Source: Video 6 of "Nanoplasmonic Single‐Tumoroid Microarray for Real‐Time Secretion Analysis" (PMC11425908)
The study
The authors built a label-free chip that records protein (VEGF-A) secretion from single colorectal cancer tumoroids by plasmonic spectroscopy while a bright-field camera films each tumoroid. Tumoroids come from the HCT116 line or from three patients (MS, NW, NS) and are kept in normoxia, hypoxia, or hypoxia after drug pre-treatment.

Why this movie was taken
It is the example for a patient MS tumoroid in hypoxia (1% oxygen) after actinomycin D, a transcription inhibitor (1 µg/mL for one hour, then replaced with expansion medium before filming). Single-panel, unstained bright-field view of one microwell unit (10× objective, 37 °C): a central tumoroid well, joined on each side through a channel of micropillars to a smaller detection well. The pale vertical band over the left detection well is probably the highlighted spectrometer slit, not a biological signal. Images every 10 min; printed clock 0 to 20.71 h. Scale bar 100 µm.

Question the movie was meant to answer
How do the size, shape and position of this tumoroid behave over about 20 h under this condition?

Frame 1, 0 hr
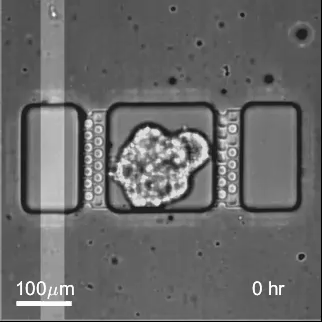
A colorectal tumoroid from patient MS is a cohesive cluster of epithelial cancer cells, held together by cell-cell junctions and typically organised into solid or lumen-containing lobes. Under low oxygen, such cells normally stabilise HIF-1α, which drives transcription of VEGF-A, and the secreted protein would diffuse between the micropillars into the flanking detection wells. Here the cells face 1% oxygen after an hour of actinomycin D, which intercalates into DNA and blocks RNA polymerase. Because the drug binds DNA tightly, its effect probably outlasts the medium change, so new hypoxic transcripts may be blunted and short-lived mRNAs and proteins, including survival factors, may run down. Secretion need not stop at once, because hypoxia also lengthens the half-life of existing VEGF mRNA in other cell lines (PMC6172842). The movie asks whether the tumoroid keeps its size, shape and position meanwhile.

At the start, the tumoroid is one compact, lobed mass about 175 µm across, touching or nearly touching the well walls on several sides. A rounded bud, joined to the main body by a broad neck, has a smooth bright rim around a darker centre, perhaps a small lumen. The main body is granular, with rounded, refractile cells at its edge; these could be healthy surface cells or early stressed ones, which unstained bright-field cannot distinguish. Almost no cells lie loose, so cohesion is intact.

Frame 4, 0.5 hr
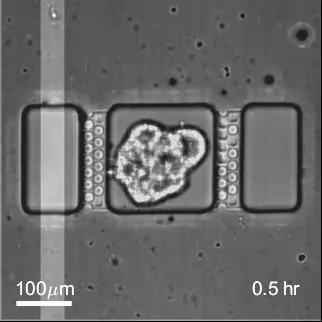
The tumoroid is shifting and tightening as one cohesive body, so its cells still have working junctions shortly after the drug pulse. Its lower margin draws several micrometres off the well wall, clearing it late in the interval, and the bud pulls back from the opposite side wall. The flank facing the other channel stays almost in place, with a small bright cell or fragment still bridging to the wall; it may act as a tether.

The knobbly edge cells merge into a smoother rim and the notch beside the bud becomes shallower, which fits adhesion drawing neighbouring cells together. In colorectal DLD-1 aggregates, rounding needs the cadherin-catenin complex and actin remodelling but little myosin II (PMC10511042), so active contraction cannot be read from the smoothing. All of this machinery is made beforehand, so blocked transcription need not stop it yet. Dark pockets in the main body become clearer, perhaps small lumens, though a slight roll or change in focal plane could also expose them. The outline shrinks by only about 3% and no cells are shed, so there is no visible sign of death.

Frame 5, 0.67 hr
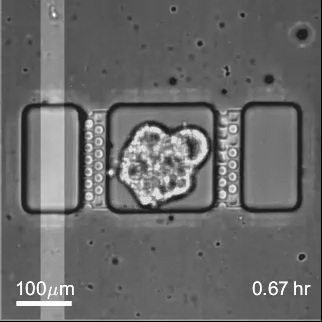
The tumoroid lets go of the wall next to the spectrometer-side channel and shifts several micrometres away within ten minutes. The small bright cell or fragment stays on the wall while a clear gap opens behind it. If it was a tether, it has now released or broken. The bud moves back toward the opposite wall and the lower tip again approaches the well edge, so the earlier retreat was not a steady contraction. A speck on the bud travels with it, suggesting that the mass moves largely as one piece.

The upper notch beside the bud deepens, and small bright knobs protrude at the lower tip, so the smoothing I described earlier has partly reversed. Dark pockets are rearranged and the bud's dark centre is more crescent-shaped, probably because the body rolled slightly. Actomyosin tension could drive this, but passive settling or medium flow could too, so the movement alone does not prove active contractility. The knobs could be surface blebs or cells turned into view; the overall size hardly changes.

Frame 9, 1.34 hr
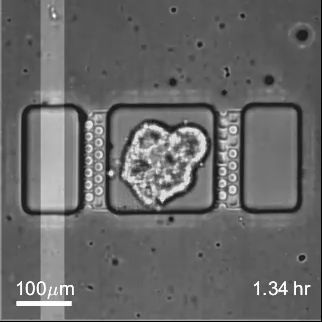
The tumoroid drifts only about 5 µm up the well, away from the lower wall, but remodels locally, its lower tip loosening while much of the rest stays smooth. A small bright knob protrudes from the tip by 1 h. A narrow cleft then separates a granular, weakly rimmed patch on the spectrometer side from the thick, smooth rim on the other. Junctions there may be weakening, with cells rounding up or starting to extrude, or a fold between two lobes may be turning into view. One small bright particle now sits beside the bud's neck and fine specks lie near the tip, possibly early shedding, but too little to call death.

The bud's crescent-shaped dark centre gradually becomes broad and mottled while its outline persists. Its lumen may be reshaping or filling with cells or debris, though rotation or refocusing could look the same. Pockets on the opposite side of the main body enlarge and sharpen, so the interior is not simply collapsing. The outline loses another 3 to 4%, slightly more than the visible shedding would explain, so mild compaction or a turn of the mass is more likely. The timing alone cannot assign any of this to actinomycin D.

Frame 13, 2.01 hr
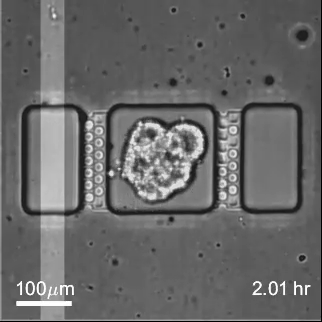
The tumoroid seals its lower tip and rounds up, so the loosening I suggested at 1.34 h was not lasting junction failure. The cleft narrows first, and by 1.84 h a continuous curved margin has replaced it. The tip draws several micrometres off the well wall, while the bud ends slightly farther from the side wall. Adhesion between neighbouring cells and cortical tension could close such a fold using existing proteins, although rolling of the mass could also hide it.

Meanwhile, the thick smooth rim beside the tip breaks into bright beads and the spectrometer-side flank becomes more granular. Surface cells are probably rounding or blebbing, an early stress response or ordinary remodelling. One or two specks appear just off that flank, but there is no bulk shedding.

Inside, the pocket in the lobe opposite the bud becomes rounder and sharper, the one below it fades, and the bud regains its dark crescent. These opposing changes suit slight rotation or refocusing better than overall lumen swelling or collapse.

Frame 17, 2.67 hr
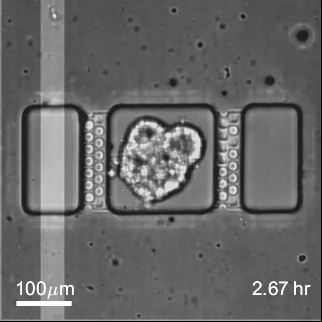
The tumoroid's surface cells are rounding up and the lower tip is loosening again, although the mass stays whole. The rim between tip and bud gathers from a lumpy band into one smooth, bright body by 2.51 h, with separate round beads beside it. This is probably a swollen or rounded cell, or a small group, on its way to extrusion; a large bleb or a cell turned on edge would look similar.

The tip narrows to a blunt point, and only in the last ten minutes does a small knob of cells or debris push through its margin. The seal I described at 2.01 h was therefore temporary. A few specks lie off the lower flank, so shedding remains slight. The tumoroid's outline is now about a tenth smaller than at the start. So few lost fragments cannot account for that, which points to compaction or turning of the mass.

The whole body moves about 6 µm toward the spectrometer-side wall, so the flank that nears this wall and the one that recedes behind are mainly displaced, perhaps with a small roll. The bud's dark crescent again turns broad and mottled, repeating the earlier reversible change, which argues against steady lumen filling. Early drug stress is possible but unproven.

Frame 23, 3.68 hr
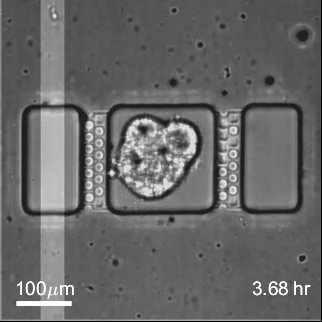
The tumoroid rounds up again as a cohesive body, and its lower half goes from a blunt point to a smooth curve. The tip knob flattens, reappears at 3.01 h and is gone by 3.17 h, after which the margin stays closed for half an hour. Adhesion and cortical tension still probably pull the surface smooth. No free cell of matching size appears, so the knob was more likely retracted or turned out of view than shed.

The smooth bright body beside the tip dims and blends into the granular rim by 3.68 h, so the extrusion I suggested at 2.67 h did not happen here; a transient bleb or cells turned on edge fits better.

The bud retreats several micrometres from its wall as the opposite flank nears the wall-bound particle, a small shift or roll. Two pockets in the main body sharpen and persist, possibly small lumens. A few fragments sit off the flank below the bud, but the slightly tighter outline shows no break-up.

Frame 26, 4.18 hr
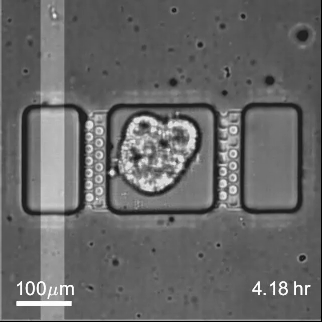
The tumoroid moves as one cohesive body, drifting several micrometres away from the lower well wall while its closed, rounded tip survives another half hour. That makes about an hour without the tip reopening, so junctions and cortical tension are probably still working well after the drug pulse. The upper lobe and bud move the same way, so this is mostly displacement with little shrinkage. Active contractility, a slight roll or passive drift could each cause it.

Inside, the bud loses the bright boundary separating its dark centre from the main body by 3.84 h, and its centre becomes smaller and patchier. A faint ring appears in the main body around 4.01 h and remains, perhaps a rounded cell or tiny lumen. The upper-lobe and central pockets persist, while the one facing the spectrometer-side channel fades. Such mixed changes fit reorientation better than general lumen collapse. Fine specks in the space below the spectrometer-side flank may be debris, but the surface shows no new breaks.

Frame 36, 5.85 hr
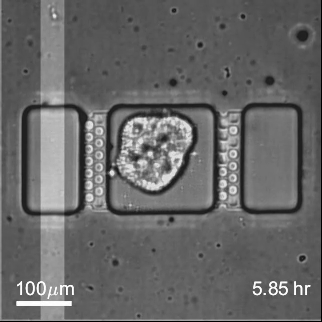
The tumoroid merges its two upper lobes into one blunter mass. The notch beside the bud shallows from about 14 µm at 4.18 h to 9 µm near 5 h and 5 µm by 5.85 h, a steady trend unlike the earlier brief smoothing. Cell-cell adhesion probably draws the lobes together: colorectal DLD-1 aggregates round up over hours through cadherin-catenin junctions and actin remodelling, largely without myosin II (PMC10511042), and proteins made before the drug pulse could suffice. A roll that hides the notch is an alternative, and the lobes are also nearing the top wall, which could soon press them flat.

Meanwhile the bud's dark centre shrinks and is lost by 5.85 h, and the upper-lobe pocket narrows to a small spot with a bright rim. Central pockets persist, so general lumen collapse is unlikely; local fluid loss, filling, compaction or reorientation could explain the mix. In the same study's untreated hypoxic MS tumoroid, the mass and its cyst-like lobes instead swell over these hours. Lumen size in intestinal organoids reports epithelial fluid transport (PMC10937908), so weak secretion here is possible, though one pair of tumoroids cannot show it.

The bud retreats several micrometres from its wall, and a shallow dent appears late in the flank below it. The spectrometer-side flank stays granular and edges toward the wall-bound particle. The lower tip remains closed, and only fine specks lie outside, so cohesion holds.

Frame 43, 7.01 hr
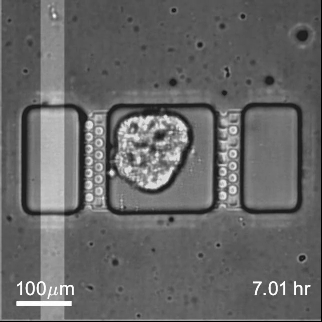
The tumoroid presses its merged upper lobes against the top wall while shifting several micrometres toward the spectrometer-side wall. The remaining notch closes to about 3 µm and the upper margin becomes flat, losing its clear gap to the wall from about 6.2 h. Most of the notch had already gone before this contact, so adhesion between the lobes is still the better explanation; from here the wall may also hold them flat. The shallow dent below the former bud largely straightens. The bud-side edge recedes mainly near the end, as the opposite flank closes on its wall, so most of this is displacement. It could reflect adhesion to the walls, active contraction or passive drift.

The interior changes piecemeal. The pocket beneath the former bud darkens and sharpens, the central one flattens into a slit, and the pocket and ring near the lower bud-side flank fade. Small lumens may be opening and closing as cells rearrange, though a slight tilt would do the same. The lower tip stays closed and only fine specks lie outside, so there is still no sign of break-up about seven hours into filming. The outline has by now lost almost a fifth of its starting area without matching debris, so compaction or reorientation is more likely than cell loss.

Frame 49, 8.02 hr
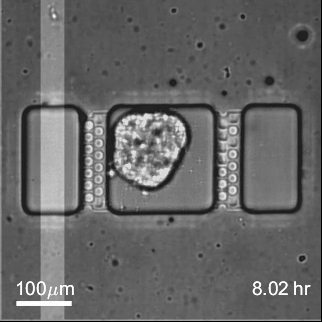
The tumoroid keeps its fused, cohesive form and settles further into the upper corner of its well, beside the spectrometer-side channel. Its lower tip draws back several micrometres, the bud-side edge shifts less, and the upper lobe stays against the top wall. The slightly shorter outline could mean mild compaction, or a tilt against the wall. The upper lobes have now shown no clear notch for about two hours, although the wall may be holding them flat.

A small bright particle, cell fragment-sized, appears just outside the lower tip at 7.68 h and then stays put. It is probably shed material, but it could also have drifted in or been uncovered. A small kink also appears in the flank below the former bud at 7.52 h, so the straightening I described at 7.01 h was incomplete.

Inside, the upper-lobe and bud-side pockets become smaller and fainter while the central slit turns into a darker spot. This fits local lumen remodelling or tilt, not general collapse.

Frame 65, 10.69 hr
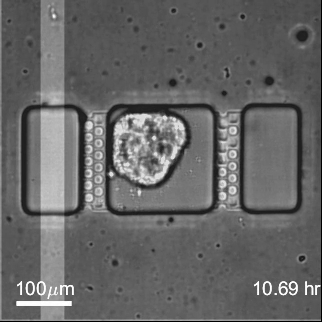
The tumoroid stops shrinking and rests in its corner while it rearranges inside. Its outline holds at about four fifths of the starting area, and the tip and upper end move by only one or two micrometres in more than two hours, so the earlier compaction has probably run its course. Rounded epithelial aggregates reach such a stable form once their cells have packed against each other (PMC10511042).

The two pockets prominent at 8.02 h fade over the first hour, and a broad dark patch develops above the lower tip by 8.85 h, then breaks up after about 9.85 h. Around then, rounded dark compartments with bright borders appear near the bud-side flank and persist. These could be small lumens, vacuoles or swollen cells. Cells may be moving and exchanging fluid locally, but slight tilt or refocusing could also reveal them, and bright-field cannot tell remodelling from early degeneration.

The tip's thick, smooth bright rim becomes thinner and more granular. The particle beside it shifts toward the spectrometer side, and somewhat more fine specks lie nearby, so it is loose, probably debris. Shedding remains slight, and nearly eleven hours into filming there is no break-up, so junctions probably still hold.

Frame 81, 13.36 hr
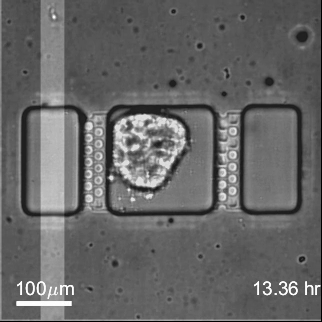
The tumoroid probably sheds its first cell-sized body here, while the rest stays cohesive. A round, granular body about 15 µm across appears against the lower tip within ten minutes, between 11.86 and 12.02 h, already at full size. An extruded, rounded cell pushed out or rolled from under the mass would look like this. Apoptosis is plausible, since transcription block can deplete MCL-1, a survival protein with a short half-life (PMC10400577), but there is no death marker and the body could have drifted in. The margin behind it stays closed, so neighbouring cells probably kept or resealed their junctions.

The body keeps its shape until 12.86 h. The tip then extends several micrometres, and its dark margin covers part of the body, leaving an irregular bright remnant by 13.36 h. Partial covering explains this at least as well as shrinkage or fragmentation.

Inside, the compartments near the bud-side flank blur into a broad dark area, and fine streaks appear from 12.86 h, perhaps stretched cell borders or a change of tilt. Their persistence, noted earlier, was therefore temporary.

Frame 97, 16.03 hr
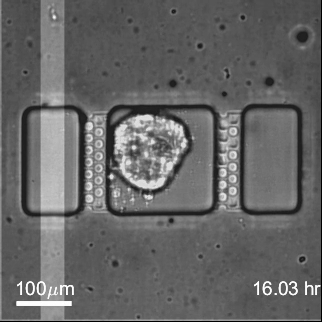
The tumoroid's well gains a second cell-sized body while the main mass rounds up and stays cohesive. Between 14.19 and 14.36 h, a granular body roughly 15 µm across appears beside the lower spectrometer-side wall, already complete and clear of the tumoroid's margin, and then stays put with more specks around it. A shed, dying cell that floated or rolled free before settling fits best, since extrusion in place would leave it touching the surface. It could also have come from beneath the mass, and bright-field gives no death marker.

The tip draws out to a point touching the older clump between about 13.86 and 15.2 h, then rounds off by 15.53 h and leaves the clump outside. Surface cells probably pulled the margin closed again, so adhesion still seems to work. By 16.03 h the lower rim is thick and smooth, and the spectrometer-side shoulder and lower flank have receded slightly.

Inside, the distinct dark pockets break up into a finer granular texture, and curved streaks sharpen near the bud-side flank. Lumens may be filling or cells degenerating, though tilt remains possible. Overall size barely changes.

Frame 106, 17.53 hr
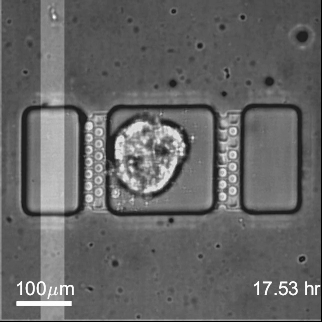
The tumoroid abruptly releases from the top wall and shifts about 10 µm down the well between 17.37 and 17.53 h, after more than an hour nearly in place. The upper surface moves about 12 µm and the lower tip only about 5 µm, so the body becomes shorter and more oval as it goes, with junctions still holding it together. The outline had begun to tighten shortly before, after 17.03 h, and ends about 7% smaller. Renewed compaction may therefore have peeled the surface off the wall; a tilt, a break in wall adhesion or passive drift could also explain it. A frayed, granular fringe with a thin projection remains on the freed surface. The projection was already emerging beside the wall by 16.7 h, so it may be blebs, debris or an adhesive strand.

The older clump at the tip almost vanishes as the tumoroid moves over it, so it is probably covered or displaced rather than reabsorbed. The bright particle on the spectrometer-side wall fades by 17.03 h, while hazy material appears between the adjacent micropillars, possibly fragments entering the channel.

The lower bud-side flank straightens under a thicker smooth rim. Two dark interior pockets sharpen again as the streaks fade, so the loss of pockets I described at 16.03 h was not lasting lumen filling.

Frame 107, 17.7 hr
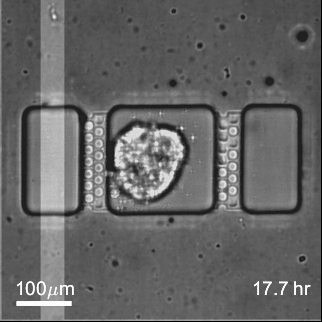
The tumoroid slides about another 10 µm down the well in ten minutes, so its release from the top wall continues as sustained movement. Both ends shift by similar amounts while the spectrometer-side flank stays close to its wall. This is mainly displacement, with no clear shrinkage, and junctions still carry the mass as a unit. Lost adhesion followed by drift or a roll could explain it; active contraction is not required.

The lower spectrometer-side surface becomes uneven as it approaches the shed body, which stays in place. Its smooth margin gives way to a granular patch reaching toward the wall, where bright material bridges the gap. Surface cells may be rounding or loosening there, or the tumoroid may be overlying and gathering old debris.

The projection on the freed surface shortens to a small stub, so it may have retracted, folded or detached. A new speck lies off the bud-side shoulder, possibly a released fragment. The bud-side pocket becomes less distinct, probably through reorientation during the movement.

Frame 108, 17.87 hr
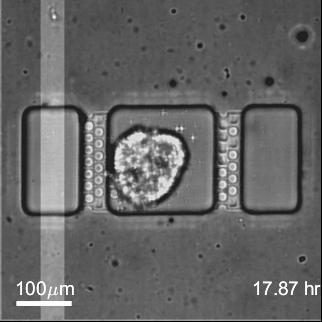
The tumoroid keeps moving down the well as one piece, and its leading end has now almost reached the lower wall. The freed surface retreats roughly 7 µm, a little less than in the previous interval. The spectrometer-side flank stays in place while the bud-side flank bulges slightly outward, so the mass may be pivoting or rolling along its wall rather than contracting.

The tip loses its crisp margin, and hazy, granular material fills part of the gap to the wall. Surface cells may be loosening or spreading there, but the tumoroid could also be pressing on debris shed earlier; focus at the wall could blur the edge too. The lower spectrometer-side surface closes on the shed body, which does not move.

The stub travels with the freed surface, so it remains attached. The shoulder specks stay fixed while another appears beside them at the retreating edge, so the speck I called possibly newly released may instead be uncovered debris stuck to the well floor. Interior pockets sharpen again, consistent with reorientation.

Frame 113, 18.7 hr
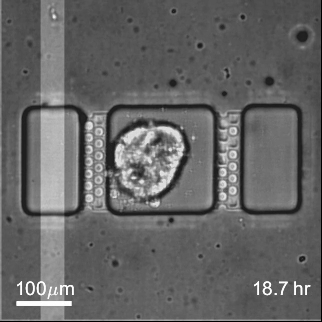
The tumoroid reverses direction, so its slide down the well was not one-way drift. It moves roughly another 7 µm toward the lower wall by 18.2 h, pauses there, then returns about 15 µm between 18.37 and 18.7 h. Both ends follow while the spectrometer-side flank stays close to its wall, where bright material still bridges the gap. Rolling about that contact, uneven tension at the surface or fluid movement could each drive the reversal.

As the tip withdraws, its margin becomes crisp again, so the haze I described at 17.87 h was probably debris or focus at the wall rather than loosening cells. A rounded body about 15 µm across is exposed outside it and barely moves as the tip recedes. It lies nearly 20 µm from where the overridden clump was, so it is probably that clump, rounded in outline again and pushed along by the passing mass; a newly extruded cell is possible. The other shed body, beside the spectrometer-side wall, has not moved, which speaks against a general flow through the well.

The returning surface covers the paired shoulder specks, supporting floor-bound debris. Inside, a bright streak sharpens beside a dark upper pocket, while the lower pocket persists. Cohesion still holds.

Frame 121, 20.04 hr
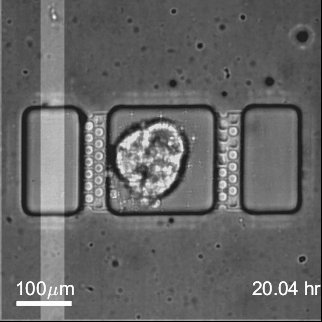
The tumoroid is reshaping instead of travelling, and its upper end is taking on a two-lobed look again. The bright streak lengthens into a cleft reaching the freed surface, with a shallow notch by 19.87 h, while the bud-side dome gains a smooth rim around a broad dark centre. The lobes that merged by about 6 h may therefore have kept a distinct boundary between them, hidden while the top wall held the surface flat. A roll could also simply turn an internal fold or lumen into view.

The lower spectrometer-side flank draws inward by about 10–20 µm, gradually after 18.87 h, uncovering debris on the floor. The bright bridging material stays on the wall as a gap opens, so it no longer holds the mass there. Surface tension or pivoting could cause this.

The tip narrows and its crisp margin frays into small beads beside the stationary rounded body. Local blebbing or shedding is likely, but uncovered old debris could look similar; the main mass remains cohesive.

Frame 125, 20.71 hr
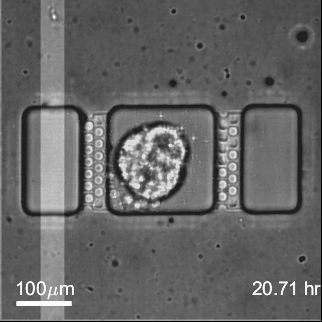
The tumoroid rounds up and probably leaves a small cluster of cells behind as filming ends. Bright clumps beside the rounded body at the tip grow distinct by 20.37 h, and a clear margin separates them from the main mass by 20.71 h. The frayed tip was therefore probably extruding or fragmenting cells, although uncovered debris may contribute. The margin closes behind them, so the remaining cells still adhere. Delayed death after actinomycin D is plausible but unproven without a marker.

The spectrometer-side flank eases several micrometres off its wall, and the whole mass settles about 6 µm down the well. The notch flattens and the bright cleft breaks into granules, so the two-lobed look was transient.

The bright mass now spans roughly 120 by 135 µm, and its projected area is nearly 30% below the start. About two thirds of that loss came in the first seven hours, before any cell-sized body appeared, and most of the rest since about 17 h. Compaction or reorientation therefore probably explains the early part, while shed cells may add to the late part.

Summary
A colorectal tumoroid is held together by cell-cell junctions and a remodelling actin cytoskeleton, which can work on pre-made proteins while actinomycin D blocks transcription. This tumoroid starts as a lobed mass with a bud. In the first 4 h it tightens and its lower tip opens and reseals repeatedly. From 4.18 to about 6 h the notch closes and the lobes merge, probably through adhesion; by 8.02 h the tumoroid lies flat-topped against the top wall, in the spectrometer-side corner. It then stays there, with constant size, until about 17 h, while interior pockets change through lumen remodelling, tilt or both. Cell-sized bodies appear outside at about 12 h and 14.4 h, probably shed cells. At 17.53 h the mass, slightly smaller again, leaves the top wall, slides down the well and partly returns by 18.7 h. A transient cleft follows, and by 20.71 h a rounded mass lies beside a cluster of probable shed cells. Cohesion lasts throughout.

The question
The movie answers this for one tumoroid. Shape: the lobed, budded mass becomes one blunt dome by about 6 h and a rounded oval by 20.71 h. Position: its centre moves about 40 µm toward the upper, spectrometer-side corner by 8.02 h, falls back about 30 µm between 17.37 and 18.37 h, and ends roughly 20 µm from where it began, always inside the well. Size: projected area falls 19% by 7 h, stays level until about 17 h, then drops in steps to 29% below the start. The early loss precedes obvious shedding, favouring compaction or reorientation, but one focal view cannot give volume. In the study's companion movies, the untreated hypoxic MS tumoroid swells by roughly a third in its first 7 h and the normoxic one inflates a cyst-like lobe. This treated one does neither, which fits a drug effect. With one tumoroid per condition, it does not prove one.

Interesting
1. The treated tumoroid shrinks and its bud loses its dark centre, whereas untreated MS tumoroids inflate. Organoid lumen size reports epithelial fluid transport (PMC10937908), so transcription block may limit secretion or lumen growth. Confidence is high for the contrast, low for the cause. Test with many tumoroids per arm, 3D lumen imaging and forskolin-stimulated swelling.

2. The lobes merge within hours of the drug pulse, and a cleft returns near 20 h. Rounding of colorectal DLD-1 aggregates depends on α-catenin and actin remodelling, with little need for myosin II (PMC10511042), so existing proteins may suffice. Confidence is moderate for adhesion-driven merging, low for a persistent boundary, since rolling and wall contact could mimic both. Test with membrane and E-cadherin imaging, nascent-RNA labelling and separate actin and myosin inhibition.

3. Cell-sized bodies appear only after about 11.8 h, near the lower, spectrometer-side flank. Delayed apoptosis is possible, because MCL-1 has a short half-life (PMC10400577). Rounded bodies also lie around the untreated hypoxic MS tumoroid later on, so shedding is not specific to the drug. Confidence is moderate for shedding, low for apoptosis. Test with caspase-3/7 and membrane-integrity dyes.

4. After hours against the top wall, the tumoroid releases and reverses its slide within about an hour, while a shed body beside it stays fixed. Compaction, lost wall adhesion or rolling could explain this better than general flow. Confidence is high for the movement, low for its cause. Test with tracer beads and non-adhesive wells.

